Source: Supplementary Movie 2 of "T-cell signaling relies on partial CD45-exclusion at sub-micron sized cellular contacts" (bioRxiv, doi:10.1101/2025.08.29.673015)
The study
The authors film human primary CD8+ T cells meeting living tumour cells, instead of artificial bilayers, to study cell contact and the start of T-cell signalling.

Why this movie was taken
It is part of the description of T cells on targets without an activating TCR ligand. The target is a monolayer of U-2 OS osteosarcoma cells whose own CD58 was replaced by CD58-HaloTag at normal levels, with the integrin ligand ICAM-1 added; a companion movie uses cells without ICAM-1. Panels, left to right: CD58 (cyan in overlay; on the U-2 OS cells, JF549 dye; it binds CD2 on T cells, and its local signal is the authors' readout of close contact), CD45 (magenta in overlay; SiR-labelled antibody, marking the T-cell surface), overlay, brightfield. Epifluorescence widefield, maximum projection of 17 planes 0.2 µm apart, 37 °C, one stack about every 20 s; printed clock 00:00 to 16:40 (min:s). Scale bar 5 µm.

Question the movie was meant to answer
Does the CD58 signal under the T cell change over time, and if so when, where and how?

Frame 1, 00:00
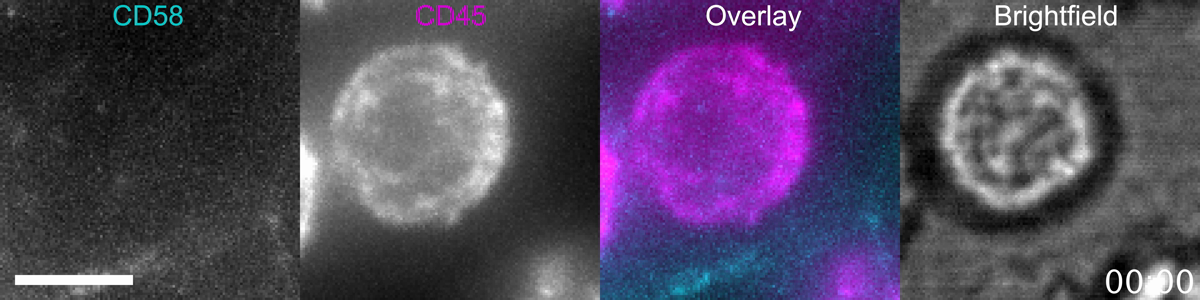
A primary human CD8+ T cell has settled on a living U-2 OS monolayer and seems not yet to have built a detectable close contact with it. The T cell carries CD2, and the tumour cell carries CD58. From other work, this pair spans only about 14 nm, so it can bind only where the two membranes come that close, past the glycocalyx and bulky proteins such as CD45. T cells commonly bridge that gap with the tips of microvilli. CD58 diffusing in the tumour membrane is then trapped by CD2, so a local rise in CD58 reports close contact. ICAM-1 offers LFA-1 a second, longer attachment, while no activating TCR ligand is present. The experiment therefore asks what contacts a T cell makes while searching, before antigen recognition.

At this moment the T cell is round, about 7–8 µm across, with no leading lamella or trailing uropod in brightfield, so it is neither spread nor visibly polarised. CD45 covers its surface in an uneven, patchy rim, probably reflecting ruffles or microvilli that widefield projection cannot resolve. CD58 beneath it stays dim and diffuse, with no convincing cluster; the faint streak beyond the T cell's edge is probably a fold or margin of tumour membrane. A few contacts too small or too weak to detect could already exist.

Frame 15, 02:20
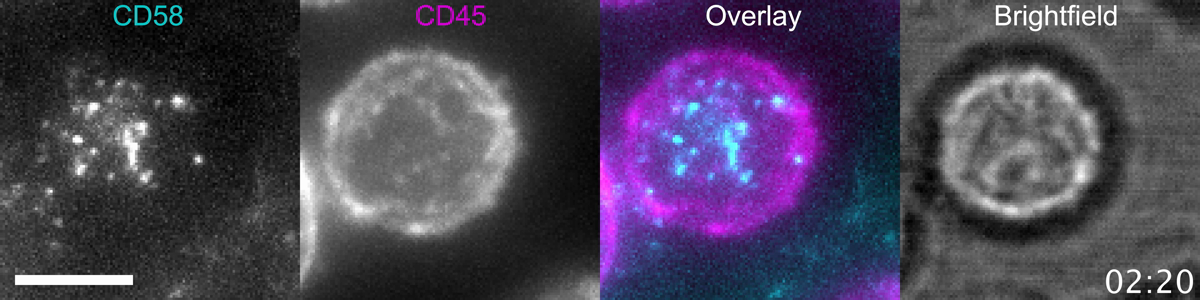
The T cell is now building close contacts with the tumour cell at many separate points, without any activating TCR ligand, and the zone they occupy widens as they multiply. CD58 first concentrates in a single spot near the middle of the T cell's underside by 00:20. A few foci join within about 0.8 µm of it by 00:40, and by 01:00 others lie up to about 2.5 µm away, with uncontacted membrane between. By 02:20 about twenty foci span nearly half of the area beneath the cell. The contact zone therefore grows outward from near the middle, but by adding discrete foci rather than as one continuous patch. A round cell settling on the monolayer would touch there first, and many protrusions, probably microvillar tips, could each push through the glycocalyx so that CD2 traps diffusing CD58. Folded tumour membrane could brighten some spots, but their confinement beneath the T cell favours trapping.

The foci rearrange between stacks, and some now form a short ridge with faint CD58 between neighbours, suggesting that contacts grow or merge. The cell outline stays round and widens only about 5%, so contact formation precedes obvious spreading. The projected CD45 signal cannot show whether CD45 is excluded from these foci, and LFA-1's contribution is not visible here.

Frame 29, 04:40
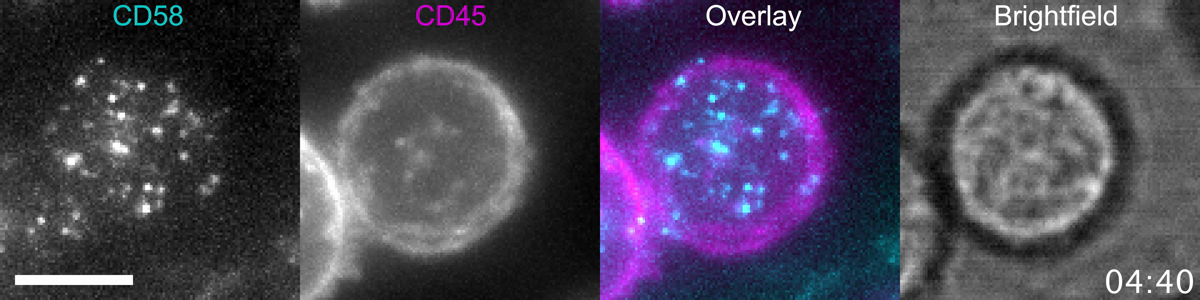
The T cell is extending its contact with the tumour cell as many small, short-lived attachments rather than consolidating them into one. The ridge seen at 02:20 splits into separate foci by 02:40–03:00 and is gone by 03:20, so my suggestion that contacts were growing or merging does not hold up; any joining there was transient. By 04:40 the foci number nearly thirty, up from about twenty, and span roughly 60% of the area beneath the cell, reaching closer to its edge. The outline stays round and widens by only about 4%.

Only about 30% of foci have a counterpart within 0.3 µm in the next stack, against 14% expected by chance, so most contacts either move or are lost and remade within 20 s. Probably actin-driven microvilli keep probing and retracting while weak CD2–CD58 bonds release and re-trap CD58. The missing TCR ligand need not explain this: on bilayers with a model glycocalyx, T cells without a TCR still formed persistent contacts [PMC10036606]. CD45-rich spots also appear inside the contact and partly coincide with CD58 foci, as expected if some foci sit on T-cell membrane projections.

A second CD45-positive cell, close by from the start, has pressed alongside since about 02:40, so CD58 spots at that border may be its own.

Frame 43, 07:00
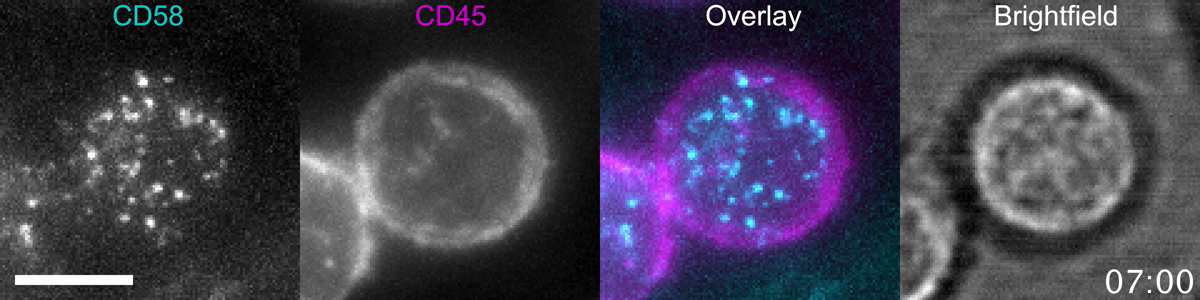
The T cell keeps remaking its close contacts with the tumour cell, and even dense local groups of them do not last. Between 05:00 and 05:20 CD58 foci crowd into a cluster low in the contact, and by 05:40 a broad central clump is prominent. The low cluster has thinned by 05:40, and the central clump breaks into separate foci at 06:00–06:40. By 07:00 many small foci remain, several in a loose arc near the contact's margin, though one such arrangement could be chance. Their number stays between about 23 and 31 throughout, so losses and gains now roughly balance.

This strengthens the case for turnover: neighbouring protrusions probably converge, then separate or detach, releasing CD58. Membrane flow carrying the contacts could contribute. No central accumulation persists, and the cell stays round as it shifts slightly under 1 µm, with its neighbour's edge advancing by a similar distance so that the two stay pressed together.

That second CD45-positive cell now has CD58 foci within its own outline, clearest at 06:40–07:00, suggesting it too forms punctate contacts.

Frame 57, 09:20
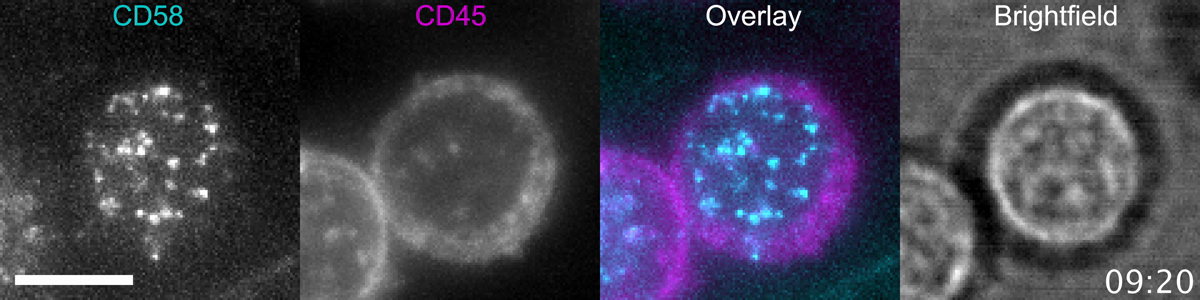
The T cell is still remaking its CD2–CD58 contacts, but it now holds some groups together longer. CD58 foci are small and scattered at 07:20–08:00. By 08:20 they crowd into a cluster low in the contact, which becomes a bright clump by 09:00 and loosens into a short chain by 09:20. A second group forms a ridge mid-contact at 09:00 and partly persists at 09:20. Neighbouring protrusions probably gather and trap more CD58 before parting, though new contacts formed close together would look similar.

Many remaining foci line the contact margin, along the upper edge at 09:00 and more widely by 09:20. This recurrence makes the earlier arc less likely to be chance, and might reflect preferential probing at the periphery.

Both T cells drift the same way by roughly 0.5–1 µm, so they remain pressed together, while the neighbour's foci weaken into haze. The main cell stays round and unspread, with no single consolidated contact.

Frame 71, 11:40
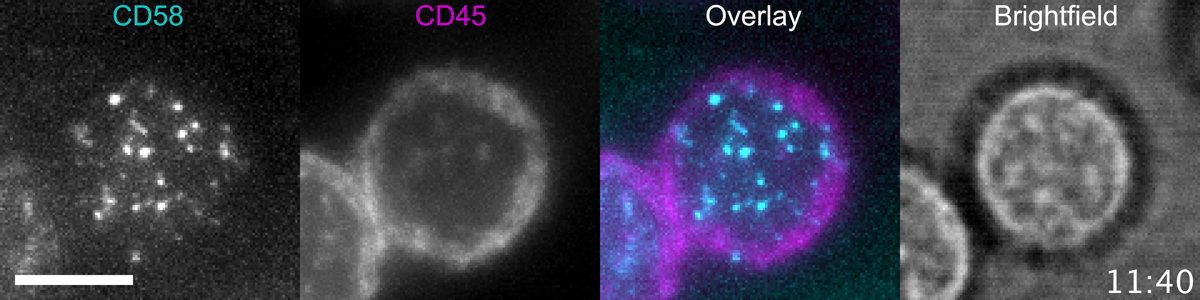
The T cell goes on replacing its CD2–CD58 contacts without consolidating them, although some contact sites now outlast their neighbours. The mid-contact ridge breaks into separate foci by 09:40, leaving a bright CD58 spot in the upper contact that stays recognisable until 10:40, moving only about half a micrometre. Here CD2 probably keeps trapping CD58 at one protrusion, though successive contacts at a favourable site, such as a gap in the glycocalyx, would look alike. By 11:20 the spot is no longer identifiable there; a bright focus over 1 µm lower may be the same contact or a new one. At the lowest part of the contact, foci also recur until 10:40 as a cluster, a chain and a compact spot, so that site stays engaged for over two minutes after gathering at 08:20 while its form keeps changing.

Elsewhere groups still form and disperse: a clump near the middle at 10:20 is reduced to small foci by 10:40, and another near the neighbouring cell at 11:20 loosens by 11:40. The upper marginal arc disperses from 09:40, but a curved row recurs along the margin away from the neighbour at 10:00–11:20, so peripheral probing remains possible. At 11:40 discrete foci, perhaps somewhat fewer, lie beneath a still round, unspread cell.

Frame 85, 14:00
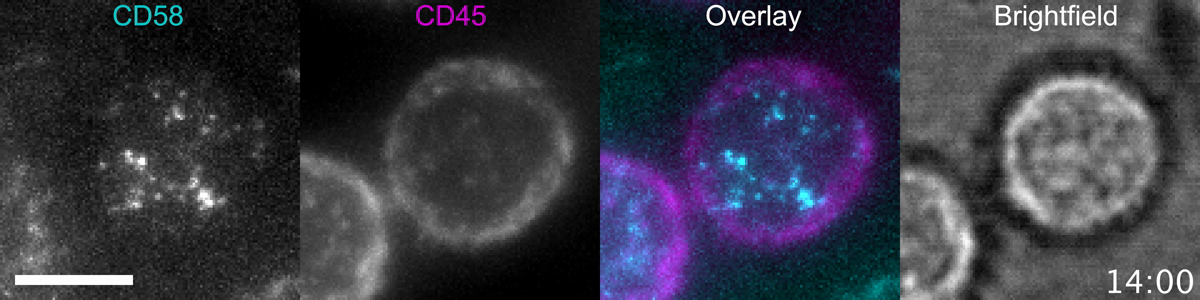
The T cell now loses many of its close contacts and keeps a few local groups of CD2–CD58 contacts as it pulls away from its neighbour. About 21–23 foci lie scattered across the contact until 13:00, but only some 13–16 remain at 13:20–14:00, and focal CD58 has fallen by about a third since 11:40. Tumour CD58 beyond the T cell does not dim, so bleaching is an unlikely cause. By 13:40–14:00 the strongest foci lie mainly in the lower half, and those above have mostly dimmed. One group of small foci gathers at the lower right at 12:40, forms a short chain by 13:00 and is a compact clump at 13:40–14:00. It persists for about 80 s, although the earlier low group lasted longer and individual foci within this one may still be exchanging.

The cell shifts about 1 µm, opening a gap in CD45 between the two cells by 13:40, while the neighbour barely moves. From 12:40 to 14:00 the lower-right clump travels about 0.8 µm, the same as the cell, so its protrusions probably stay engaged while CD2 re-traps CD58 along the way; dragging of tumour membrane could look similar. The retained groups lie partly on the trailing side, perhaps reflecting early polarity, but the cell remains round and the redistribution is still brief.

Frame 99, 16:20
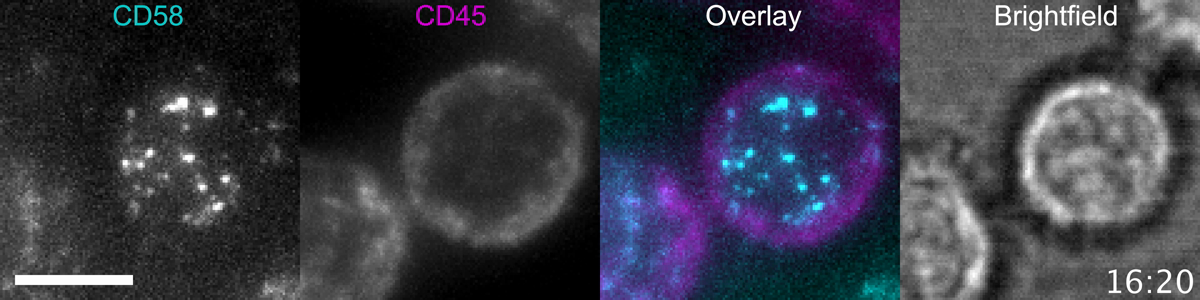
The T cell now maintains three broad contact regions while remaking the CD2–CD58 contacts within them. CD58 foci recur in the upper, left and lower-right parts of the contact from 14:20 to 16:20, but their form changes at almost every stack. The lower-right clump separates by 14:20, re-forms as a chain at 14:40 and has loosened again by 15:00. The left contacts draw into two short ridges at 15:00, condense into one very bright compact spot at 15:40 and split again by 16:00, so even this strong local accumulation is brief. The upper spot stays nearly fixed from 14:20 to 15:20, then gives way to small foci at 15:40–16:00 and a short ridge with a bright neighbour at 16:20.

The regional pattern holds about half its correlation over 80–100 s, against roughly a quarter to a third earlier, while the pattern of individual foci is largely lost within 40 s. Protrusions probably return to favourable membrane sites, or a few stay engaged while others exchange around them; 20 s sampling cannot separate these. The renewed upper contacts reverse the lower-half bias, weakening my suggestion of early polarity.

By 16:20 the cell has shifted roughly 0.7 µm, still round and without a consolidated central contact. The neighbour becomes irregular and moves closer again, perhaps starting to polarise.

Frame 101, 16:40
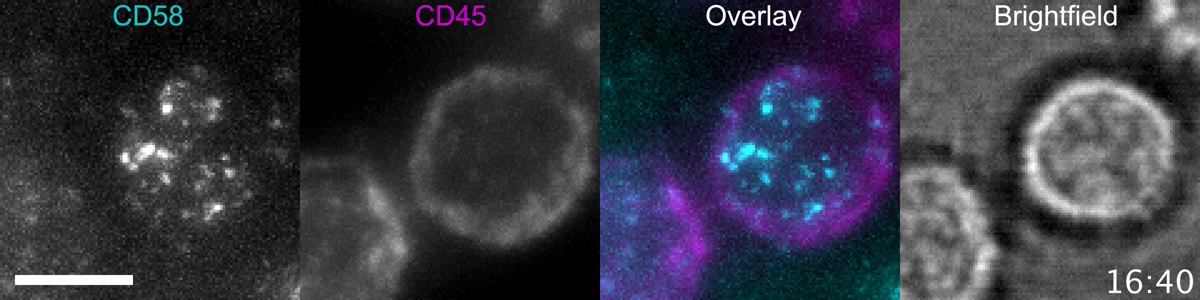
The T cell ends the movie still redistributing its CD2–CD58 contacts between sites. Within 20 s, the upper ridge and its bright neighbour give way to one compact CD58 focus and dimmer patches, and the bright central focus fades. The left contacts meanwhile thicken into a nearly continuous ridge about 1.5 µm long. New protrusions probably engaged beside existing ones there, or neighbouring ones converged, perhaps including the central contact; locally trapping more CD58 at existing sites could look similar. Earlier ridges broke up within a few stacks, so this one need not be stabilising.

CD58 still marks all three contact regions, supporting persistence of the regions rather than of individual foci. The cell shifts only about 0.3 µm and stays round. Without an activating TCR ligand, it has therefore sustained scattered, changing close contacts for over 16 minutes without a lasting central accumulation or obvious spreading. Whether ICAM-1 helps hold it there needs the companion movie.

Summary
The T cell examines the tumour cell through many small close contacts. From other work, CD2–CD58 contacts are only about 15 nm deep and about 0.4 µm wide [PMC11969063], so trapped CD58 marks places where the membranes come that close. At 00:00 the T cell shows no convincing CD58 focus. The first appears near the middle of its underside by 00:20, others arise separately by 01:00, and about twenty span nearly half of the cell's area by 02:20. The contact zone widens by adding separate foci, probably microvillar contacts, rather than as one spreading patch.

By 04:40 nearly thirty foci span about 60% of the underside, and the cell then keeps remaking them. CD58 gathers into clumps or ridges (05:20–05:40, 09:00, 15:40) that change or break up within a few stacks. Foci fall to about 13–16 at 13:20–14:00 and partly recover, recurring in three regions from 14:20 to 16:40. The cell stays round, 7.5–8.3 µm across, without obvious spreading or lasting central accumulation. A neighbouring T cell also shows foci, clearest at 06:40–07:00.

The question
Yes. CD58 beneath the T cell changes from no detectable cluster at 00:00 to many submicrometre foci by 02:20. The occupied area expands until about 05:40, stays broad to 12:20, then shrinks to fewer, denser groups by 13:40. Foci move, fade, reappear and group throughout; only about a third have a counterpart within 0.3 µm after 20 s. They never consolidate into one lasting central contact.

The movie answers when, where and in what pattern clearly for this one cell, but how only partly. Sampling every 20 s cannot separate moving contacts from replaced ones, and widefield projection cannot show microvilli or CD45 exclusion. In the companion movie without ICAM-1, one irregular T cell forms fewer foci and often gathers CD58 into a small central area, so ICAM-1 probably favours numerous, separated contacts. With ICAM-1 and a TCR-engaging ligand, another companion T cell spreads to over 10 µm. These are single-cell comparisons.

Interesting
1. The round T cell ends about 3.5 µm from its starting place, and its CD58 contacts go with it. It may step by making and releasing contacts, or be pushed or carried by tumour-membrane movement. The shift is clear, the mechanism uncertain. Fiducials on the tumour membrane, actin inhibition and CD2 blockade would help separate these.

2. Late contact regions outlast their foci (14:20–16:40), more than regions did earlier, although one low site also lasted from 08:20 to 10:40. Favourable gaps in the glycocalyx, or T-cell domains that keep producing protrusions, could explain this. The regions persist equally well measured against the cell or the image field, so this movie cannot choose. Faster lattice light-sheet imaging with glycocalyx labelling or trimming would test it.

3. CD45-rich spots appear inside the contact after about 02:00 and partly coincide with CD58 foci, while lasting longer than them. They may be T-cell membrane projections, some of them engaged, or internalised antibody; widefield blur would hide local CD45 exclusion, so confidence is low. Volumetric imaging with a membrane dye would test it.

